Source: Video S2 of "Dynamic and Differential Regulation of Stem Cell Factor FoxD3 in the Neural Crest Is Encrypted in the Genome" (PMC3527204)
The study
The authors search the non-coding DNA around FoxD3, a transcription factor gene expressed in premigratory and migrating neural crest, for enhancers. They test candidate regions by electroporating fluorescent reporters into chick embryos.

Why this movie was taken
It compares two of these enhancers, NC1 and NC2, in the same living tissue. Wild-type chick embryos were co-electroporated with NC1:eGFP (green) and NC2:Cherry (red), and cranial neural crest was filmed by time-lapse microscopy. Each colour reports cells in which that enhancer is or recently was active; the fluorescent proteins may outlast enhancer activity. Only electroporated cells can be labelled. Single panel, with colours over a grey image of the tissue. The view resembles the transverse midbrain slice culture used for the companion movie, but the paper does not explicitly say this one is a slice. Frame interval, duration and scale are not given; many frames are repeats (about 73 distinct of 413).

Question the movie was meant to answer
Where and when does each reporter appear in the cranial neural crest, and how do the green and red cells relate to each other over time?

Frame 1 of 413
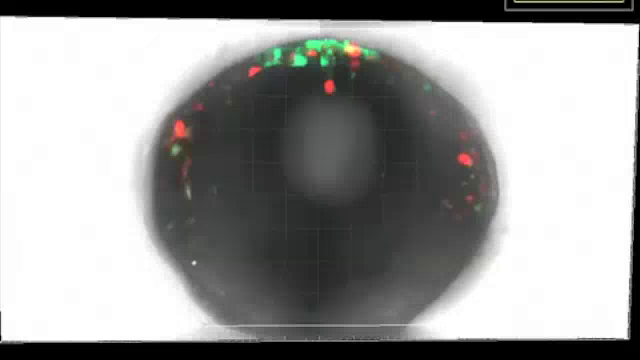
Cranial neural crest cells arise in the dorsal neural tube. In chick embryos generally, they loosen from the epithelium through an epithelial-to-mesenchymal transition and migrate laterally and ventrally beneath the ectoderm, later forming facial skeleton, glia, sensory neurons and pigment cells. FoxD3 helps maintain and specify this population before and during departure. Here two of its candidate enhancers report side by side: NC1 through eGFP and NC2 through Cherry. The movie can therefore test whether they work in the same cells or at different places and stages.

Emigration already appears to be under way. The tissue is almost certainly a transverse slice, because the companion movie, described as a cranial slice preparation, shows the same labelled cells; the pale central area is probably the neural tube lumen, with the dorsal midline above it. NC1:eGFP cells crowd the dorsal midline, where premigratory or just-emerging crest would lie, with fewer NC2:Cherry cells among them and slight signal overlap. Scattered cells along both flanks match the migratory route; bright NC2:Cherry cells stand out there, beside weaker NC1:eGFP cells and one faint left-flank cell carrying both. One NC2:Cherry cell lies deeper, just above the lumen, perhaps still within the neuroepithelium.

This pattern suggests NC1 dominates dorsally and NC2 is relatively stronger in migrating cells. However, mosaic electroporation and long-lived reporters mean a single frame cannot establish a switch between enhancers.

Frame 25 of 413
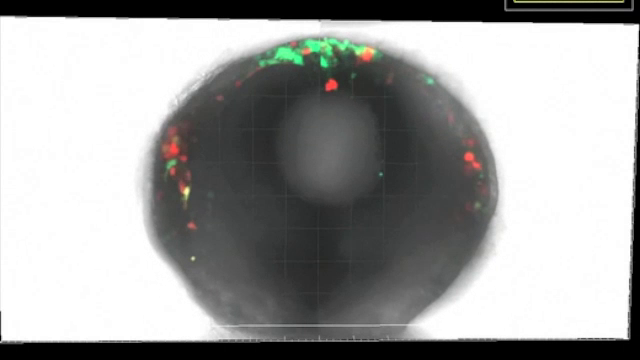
Crest cells are leaving the dorsal midline and advancing along the flank route. The clearest example is the NC2:Cherry cell at the lateral edge of the midline cluster. It moves ventrolaterally beneath the surface, its body shrinks to a small, dim spot, and it now trails a long, thin process back toward the cluster. That process is probably a retraction fibre or stretched tail still attached to neighbours, although the dimming could also mean the body is leaving the focal plane.

NC1:eGFP cells mostly stay at the midline, but those on the same side spread and lengthen laterally, probably preparing to leave. On the flank ahead, the compact NC2:Cherry group shifts ventrally and resolves into more cells, partly because the first frame was coarser. An elongated cell there carries both reporters and brightens, so the enhancers are not mutually exclusive.

The deep NC2:Cherry cell above the lumen hardly moves, consistent with its still being held in the neuroepithelium.

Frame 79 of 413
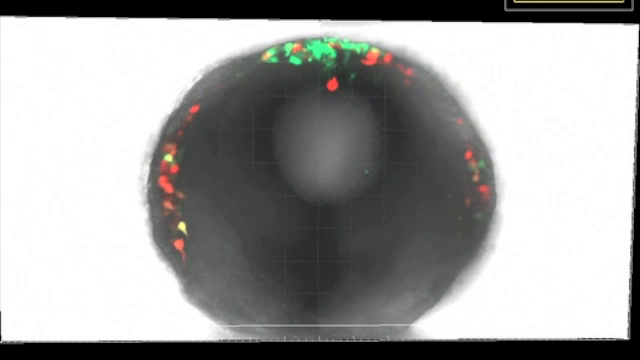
Cranial crest cells keep leaving the dorsal midline and streaming down both flanks, and most of the clearly moving cells carry NC2:Cherry. On the left flank, what I called a retraction fibre now looks like an elongated NC2:Cherry cell: it crawled steadily away from the cluster behind the dimmer cell and has nearly reached the rear of the stream. That stream has spread ventrally into a looser file. At its front an NC2:Cherry cell extends a ventral process, while the double-labelled cell moves faster and closes the gap behind it. On the opposite side, NC2:Cherry cells now reach out from the edge of the midline cluster.

Most NC1:eGFP cells remain at the midline, so those I thought were preparing to leave have mostly not left. One NC1:eGFP cell in the left stream now shows both signals, perhaps because NC2 has switched on, though overlap with an NC2:Cherry neighbour could explain it. The deep NC2:Cherry cell stays anchored, with its dorsal end now tapered.

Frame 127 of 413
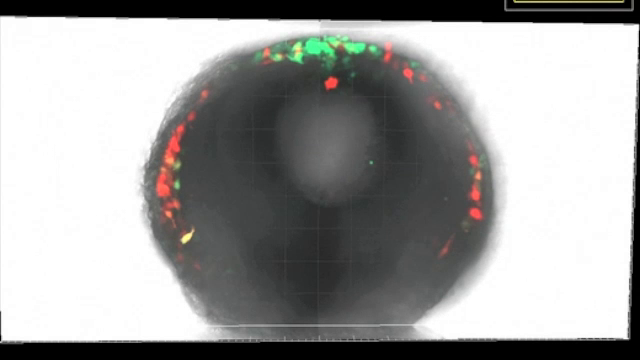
Cranial crest cells are now feeding both streams from behind, and nearly all the followers carry NC2:Cherry. On the left, elongated NC2:Cherry cells travel in single file across the once almost empty gap below the midline and pack into the rear of the stream. On the right, others leave the cluster edge and space out along the flank, while a spindle-shaped NC2:Cherry cell moves ahead of that stream. Such cells lead only among those labelled here: the companion movie of the same slice shows Sox10E2-positive cells, many without NC2, farther ventral on the left flank.

The right stream also contains cells with both reporters. One brightens and lengthens beside NC1:eGFP neighbours, and a faint, mostly NC1:eGFP cell farther ventral begins to show NC2:Cherry.

The left stream's NC1:eGFP cell stretches and slips to the inner side of its NC2:Cherry neighbours, where it shows NC1:eGFP almost alone. The double signal I noted earlier was therefore probably overlap, not NC2 switching on. The double-labelled cell near the front remains positive for both; it slows, sends a process inward and reorients, probably probing its surroundings. The leader ahead of it fades, perhaps by leaving the focal plane.

Most NC1:eGFP cells still hold the midline, and the deep NC2:Cherry cell stays put but loses its taper.

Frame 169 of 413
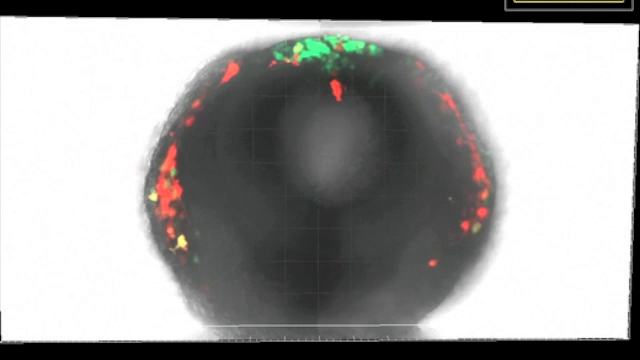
NC2:Cherry crest cells are draining from both edges of the midline cluster, while NC1:eGFP cells still hold the centre. On the left, an NC2:Cherry cell draws out into a thin spindle and breaks free. It then slows, rounds up and extends a process down the migratory route, before pulling its body into a teardrop. This looks like probable detachment followed by renewed polarisation. On the right, followers close the gap into an almost continuous chain, while the spindle-shaped leader moves ventrally and inward, then shrinks to a small spot.

A second double-labelled cell brightens inside the left stream and crosses to its outer edge, leaving NC1:eGFP cells on the inner side. My overlap explanation is therefore weaker: a true double-positive cell may have been beside them. The frontal double-labelled cell advances only slowly, changing shape repeatedly.

The deep NC2:Cherry cell finally lengthens and shifts toward the lumen. It may be a neuroepithelial cell moving apically rather than crest preparing to leave.

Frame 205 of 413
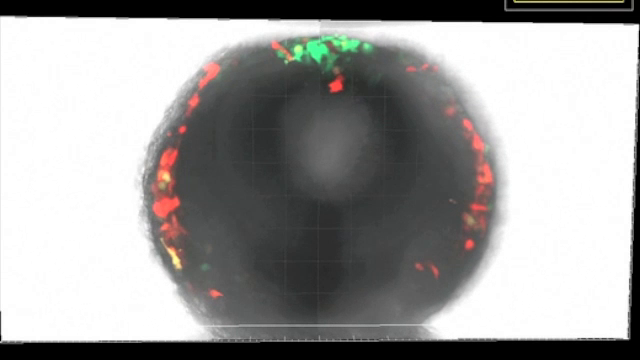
Migrating crest cells keep switching between pausing and polarised crawling. On the left, the frontal double-labelled cell rounds up, spreads several processes, then draws its body into a long spindle aligned ventrally: probably one protrusion has won and directional migration has resumed. The teardrop-shaped NC2:Cherry cell at the rear likewise becomes lobed, turns across the route, then lengthens along it. An NC2:Cherry cell appears ahead of this stream, perhaps the faded leader returning to focus.

On the right, the chain shifts ventrally faster than it is replenished, reopening a gap near the midline, where another NC2:Cherry cell emerges and stretches laterally. A second cell seems to catch up with the leader, although division is possible.

NC1:eGFP cells still hold the midline. Within the left stream, the outer double-labelled cell disappears, while an NC1:eGFP cell again shows both signals; overlap remains possible.

The deep NC2:Cherry cell shortens and retreats slightly dorsally, so the apical movement I suggested was not sustained. Two dimmer bodies now show between it and the NC1:eGFP cluster, the upper one carrying both reporters, so the deep NC2:Cherry domain is no longer a single cell. They may be switching NC2 on or coming into focus.

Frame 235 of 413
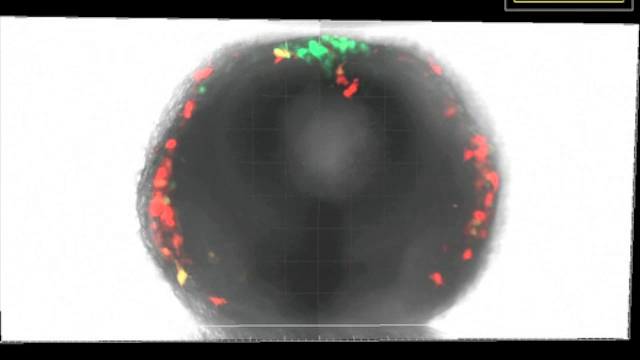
A crest cell carrying both reporters appears to be leaving the NC1 domain. On the left edge of the midline cluster, an NC1:eGFP cell with some NC2:Cherry signal extends a process, stretches laterally and slides over its NC2:Cherry neighbour, opening a gap from the NC1:eGFP cells. Overlap adds to its double signal now, but that signal appeared before the two cells met. NC2 may therefore switch on in NC1-labelled cells as they depart, although most NC1:eGFP cells stay put. A small NC1:eGFP cell also brightens beneath the last NC2:Cherry follower on this flank; it may be entering focus.

The frontal double-labelled cell crawls ventrally, then shortens into a compact body. On the right, the leading pair becomes one compact NC2:Cherry body, weakening the division idea; they may have been parts of one cell.

The deep NC2:Cherry cell moves toward the lumen again, so its earlier retreat was temporary. A thin link joins it to the NC2:Cherry body above, which borders the brightening double-labelled one, so these cells form a chain from the NC1:eGFP cluster toward the lumen. The lumenward shift fits a neuroepithelial cell, whose nucleus normally returns to the apical surface before division (PMC4309187), but it does not exclude crest.

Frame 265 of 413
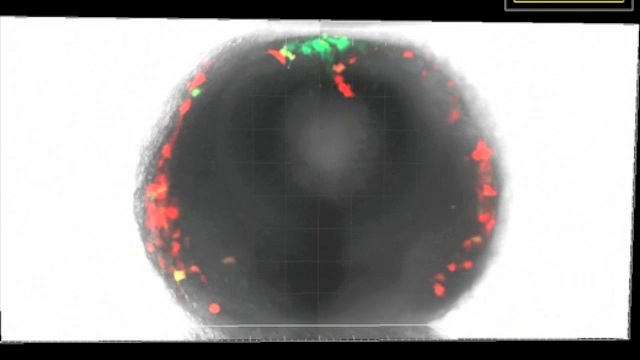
The cell I thought was leaving the NC1 domain has stalled, and its NC2:Cherry neighbour departs instead: that neighbour stretches laterally from under it and tilts down the route as a wedge-shaped cell, while the double-labelled cell shifts slightly back toward the NC1:eGFP cluster. As they separate, it looks greener but keeps both signals, so overlap had added Cherry without explaining it all. Double labelling therefore does not guarantee immediate departure.

Down the left flank, NC2:Cherry followers lengthen until a thin process nearly joins two of them, probably crawling in file with contact. The small NC1:eGFP cell brightens among them, so NC1 reporter is not confined to the midline. The frontal double-labelled cell stays in place, reshaping its processes; the NC2:Cherry cell ahead withdraws its processes and becomes spherical, either pausing or preparing to divide. A faint double-labelled cell strays inward.

On the right, the leader extends a ventral process, then draws its body forward, with followers behind. Above the lumen, the lumenal end of the deep NC2:Cherry chain resolves into two stacked bodies, the lower one rounded; division and a second cell sliding out from behind would both fit. The double-labelled body at the chain's dorsal end brightens.

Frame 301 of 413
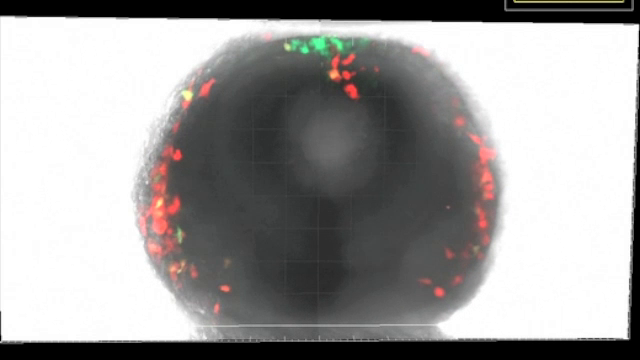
Already-migrating crest cells can apparently turn on NC2. On the left flank, the small NC1:eGFP cell gains NC2:Cherry step by step, from about a third of its eGFP signal to parity, while the eGFP stays steady, so entry into focus cannot explain the gain. Its nearest NC2:Cherry neighbour has meanwhile pulled away inward and elongated, so overlap alone is a poorer explanation, though another NC2:Cherry cell still touches it. Late-maturing Cherry could delay the signal.

The midline double-labelled cell rounds up, dims and settles against the NC1:eGFP cluster. The neighbour that left it shrinks and fades near the surface, probably leaving focus, so its arrival in the stream is unseen.

Above the lumen, a rounded NC2:Cherry body separates toward the lumen and is then linked again to the group, while several cells, one carrying both reporters, cluster above. Neuroepithelial progenitors generally divide at the apical surface (PMC4309187), but no cleavage is seen here.

At the left front, the spherical NC2:Cherry cell becomes two touching lobes joined at a waist, then elongates. That sequence suggests division, but the lower lobe thins and fades, leaving one bright body, so a pause followed by repolarisation remains possible. The frontal double-labelled cell thins and dims, while an NC1:eGFP cell emerges along the stream's inner side.

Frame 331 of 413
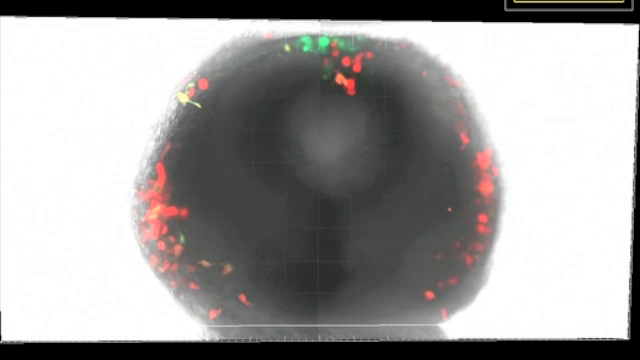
Crest cells carrying both reporters are actively migrating, so the NC1/NC2 overlap is not confined to stalled cells. On the upper left flank, the small cell that gained NC2:Cherry keeps both signals and sends out a long process, even with its body clear of most NC2:Cherry signal. This strengthens the case for true co-expression. A rounded NC2:Cherry neighbour now has another beside it; division or a cell entering focus would both fit.

At the left front, a double-labelled cell brightens, branches, then slides inward and compacts. A thin process bridges toward the stray double-labelled cell, probably exploratory contact, before its body dims. Behind, a rear NC2:Cherry cell elongates and packs into the stream, while another reaches inward across the route. Leading NC2:Cherry cells advance ventrally on both sides.

The midline NC1:eGFP cluster thins without a visible exodus, so reporter decay or focus may contribute. In the deep group, the double-labelled cell bridges to the body near the lumen and they close up again, weakening the division idea.

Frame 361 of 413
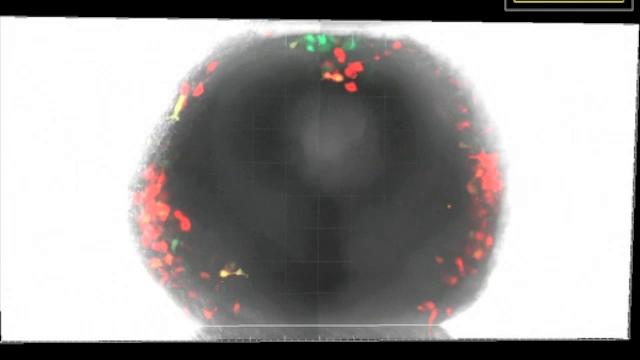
Crest cells are still leaving the midline, and at least one comes from the NC2:Cherry group beneath it. On the right, a cell at that group's upper edge reaches dorsally, then an NC2:Cherry cell appears just under the surface and moves laterally, probably the same one. My neuroepithelial reading therefore cannot cover the whole group, although its lumenal body again separates without leaving.

Lower on the right, an NC2:Cherry follower sends a process to the stream, then pulls its body in, packing the rear into a dense mass. Faint double-labelled cells now show along its inner side, adding to those seen farther down this stream earlier. At the front, an NC2:Cherry cell extends a long ventral process.

On the left, the upper double-labelled cell repeatedly extends and withdraws processes, then elongates ventrally with little net advance, so it is probably probing. The stray one brightens and extends inward. The NC2:Cherry cell that reached inward earlier has pulled away from its stream. Most NC1:eGFP cells remain at the midline.

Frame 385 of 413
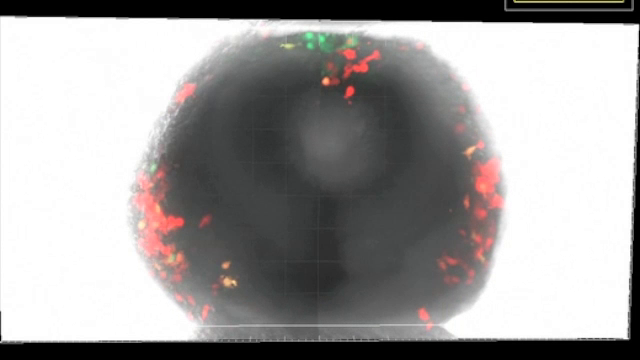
Migrating crest cells do not always move away from the midline. High on the left flank, an NC2:Cherry follower slides steadily back dorsally before fading, while the two cells below it touch, branch and draw together along the route. Beside them, the double-labelled cell contracts, rounds up, slips to the surface as a sliver and disappears. Because both reporters vanish together within a few frames, it probably left focus rather than switching off either enhancer.

On the right, the front NC2:Cherry cell draws its body down behind its ventral process. Behind the dense mass, a double-labelled cell brightens and lengthens, so overlap also occurs at that stream's rear.

The stray double-labelled signal resolves into several bodies, through division, fragmentation or neighbours entering focus. At the midline, the left-edge double-labelled cell probes downward, shortens, then stretches laterally without leaving. NC2:Cherry cells beneath reach dorsolaterally to the right, supporting crest identity for some of them, while most NC1:eGFP cells remain in place.

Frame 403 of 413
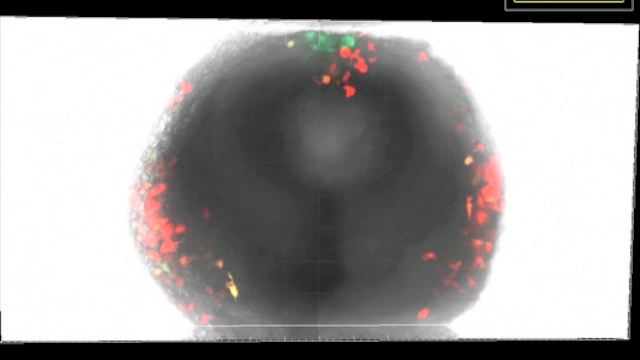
Crest cells still alternate between rounding up and polarised crawling, and the stray double-labelled cell now gives the clearest example. Its several lobes gather into one teardrop, which stretches ventrally into a spindle with a thin trailing process. Most of what I read as several bodies was therefore probably one cell with protrusions, though a smaller double-labelled body stays separate above it. NC2 activity and NC1 reporter thus coexist in a cell that is repolarising, although eGFP may simply persist.

On the right, the front NC2:Cherry cell loses its ventral process and turns compactly across the route, and the double-labelled cell at the stream's rear rounds up: both probably pauses.

At the midline, the left-edge double-labelled cell contracts to a small sphere, still without leaving. NC2:Cherry cells beneath withdraw their dorsolateral reach and round up. Another NC2:Cherry cell brightens under the right surface, but its route there is unseen. Most NC1:eGFP cells stay dorsal.

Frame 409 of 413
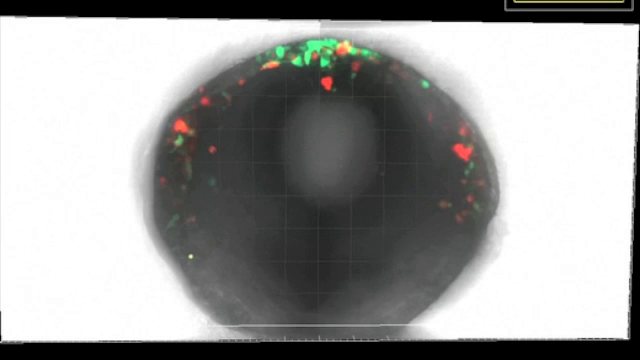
The crest has not run backward: cells, tissue outline and lumen all revert at once, so the recording has restarted. This image is slightly earlier than frame 1: in the companion movie of the same slice, the clock reads zero at the matching image and has advanced two time points by frame 1. The first emigrant on the left still lies against the midline cluster here, showing both signals, perhaps through overlap, and stood clear as an NC2:Cherry cell in frame 1. Departure had therefore begun when filming started.

At the start, bright NC1:eGFP cells dominate the dorsal midline, and the flanks hold sparse NC2:Cherry cells with a few weak NC1:eGFP cells. By the end, dense NC2:Cherry streams reached much farther ventrally and covered roughly eight times the area, with some double-labelled cells, while the midline NC1:eGFP group had shrunk to about a third of its area and dimmed. This supports NC1 reporting mainly dorsal crest and NC2 increasingly marking migrating crest, with overlap. Emigration alone may not explain the gain in NC2:Cherry; new enhancer activity, Cherry maturation, division or cells entering focus could contribute. eGFP decay or dilution, or focus, could explain the dorsal loss.

Above the lumen, one prominent NC2:Cherry body precedes the later group.

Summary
Cranial neural crest cells leave the dorsal midline and migrate ventrolaterally beneath the surface in two flank streams; this movie shows how two FoxD3 enhancers mark them. The companion movie shows the same cells in a slice preparation and adds a Sox10E2 reporter. No time scale is given, so times are frame numbers. At frame 1, NC1:eGFP cells crowd the midline and sparse, mostly NC2:Cherry cells mark both flanks. By frame 127, NC2:Cherry followers had left the cluster edges and were joining the streams, often in single file. By frame 265 the streams reached far ventrally, and by frame 361 they were dense, with the foremost labelled cells near the bottom of the tissue. Individual cells crawled, rounded up, probed with processes and repolarised, and one moved back dorsally (by frame 385), so progress was uneven. Most NC1:eGFP cells stayed at the midline, where their group shrank to about a third of its area and dimmed, mainly after frame 200. Double-labelled cells were present on the left flank from the start and in both streams by frame 127. NC2:Cherry signal above the lumen grew from one prominent body to several. At frame 409 the recording had restarted, at an image slightly earlier than frame 1.

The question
Partly answered. NC1:eGFP labels mainly the dorsal midline throughout (frames 1, 127, 265, 361), whereas NC2:Cherry predominates in migrating cells and spreads with the streams (127–361). The separation is incomplete: NC2:Cherry cells also lie at and beneath the midline, some NC1:eGFP cells are on the flanks, and some migrating cells carry both reporters (127, 265, 361). One flank cell gained Cherry while its eGFP stayed steady (265–301), consistent with NC1 activity preceding NC2; a dimmer right-flank cell may have done the same (about 94–150). The companion movie extends the picture: Sox10E2 signal is essentially absent from the midline and lies on average farther ventral than NC2, and the share of NC2 signal that also carries it rises from roughly a fifth to over half. NC2:Cherry cells are therefore not always the true migratory front. The movie cannot establish a general order, because labelling is mosaic, reporters mature and persist differently, overlap and focus confound colour, and both reporters are already present at frame 1.

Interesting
1. Most NC1:eGFP cells never visibly left the midline (frames 1–403). They could be late-leaving crest or dorsal neural tube cells that stay, such as roof plate. In the trunk, roof plate progenitors reach the midline only after crest has left (PMC8070085). Retention is fairly certain; identity is not. Photoconversion of single cells, followed by staining for crest and roof plate markers, would test this.

2. One flank cell gained NC2:Cherry after leaving the midline region (265–301) and kept both signals while extending processes (331–361). In the companion movie, the frontal double-labelled cell also gained Sox10E2 signal (25–265) while its NC1 and NC2 reporters stayed bright. Individual cells may thus pass from NC1 to NC2 to Sox10E2 activity during migration. Confidence is moderate, since Cherry may mature late, a neighbour touched the first cell, and no single cell showed all three steps. Swapped fluorophores, destabilised reporters and nascent reporter RNA imaging would separate these explanations.

3. NC2:Cherry cells accumulated above the lumen (one prominent body at frame 1, dim bodies above it by 205, a chain by 265, several cells by 361), and one probably moved to the surface. They lacked visible Sox10E2 in the companion movie. The group may mix late-emigrating crest with neuroepithelial cells, and may grow by division, new NC2 activity or cells entering focus. Accumulation is fairly certain; its cause is not. Three-dimensional tracking with a nuclear label, plus basement membrane and crest marker staining, would help.

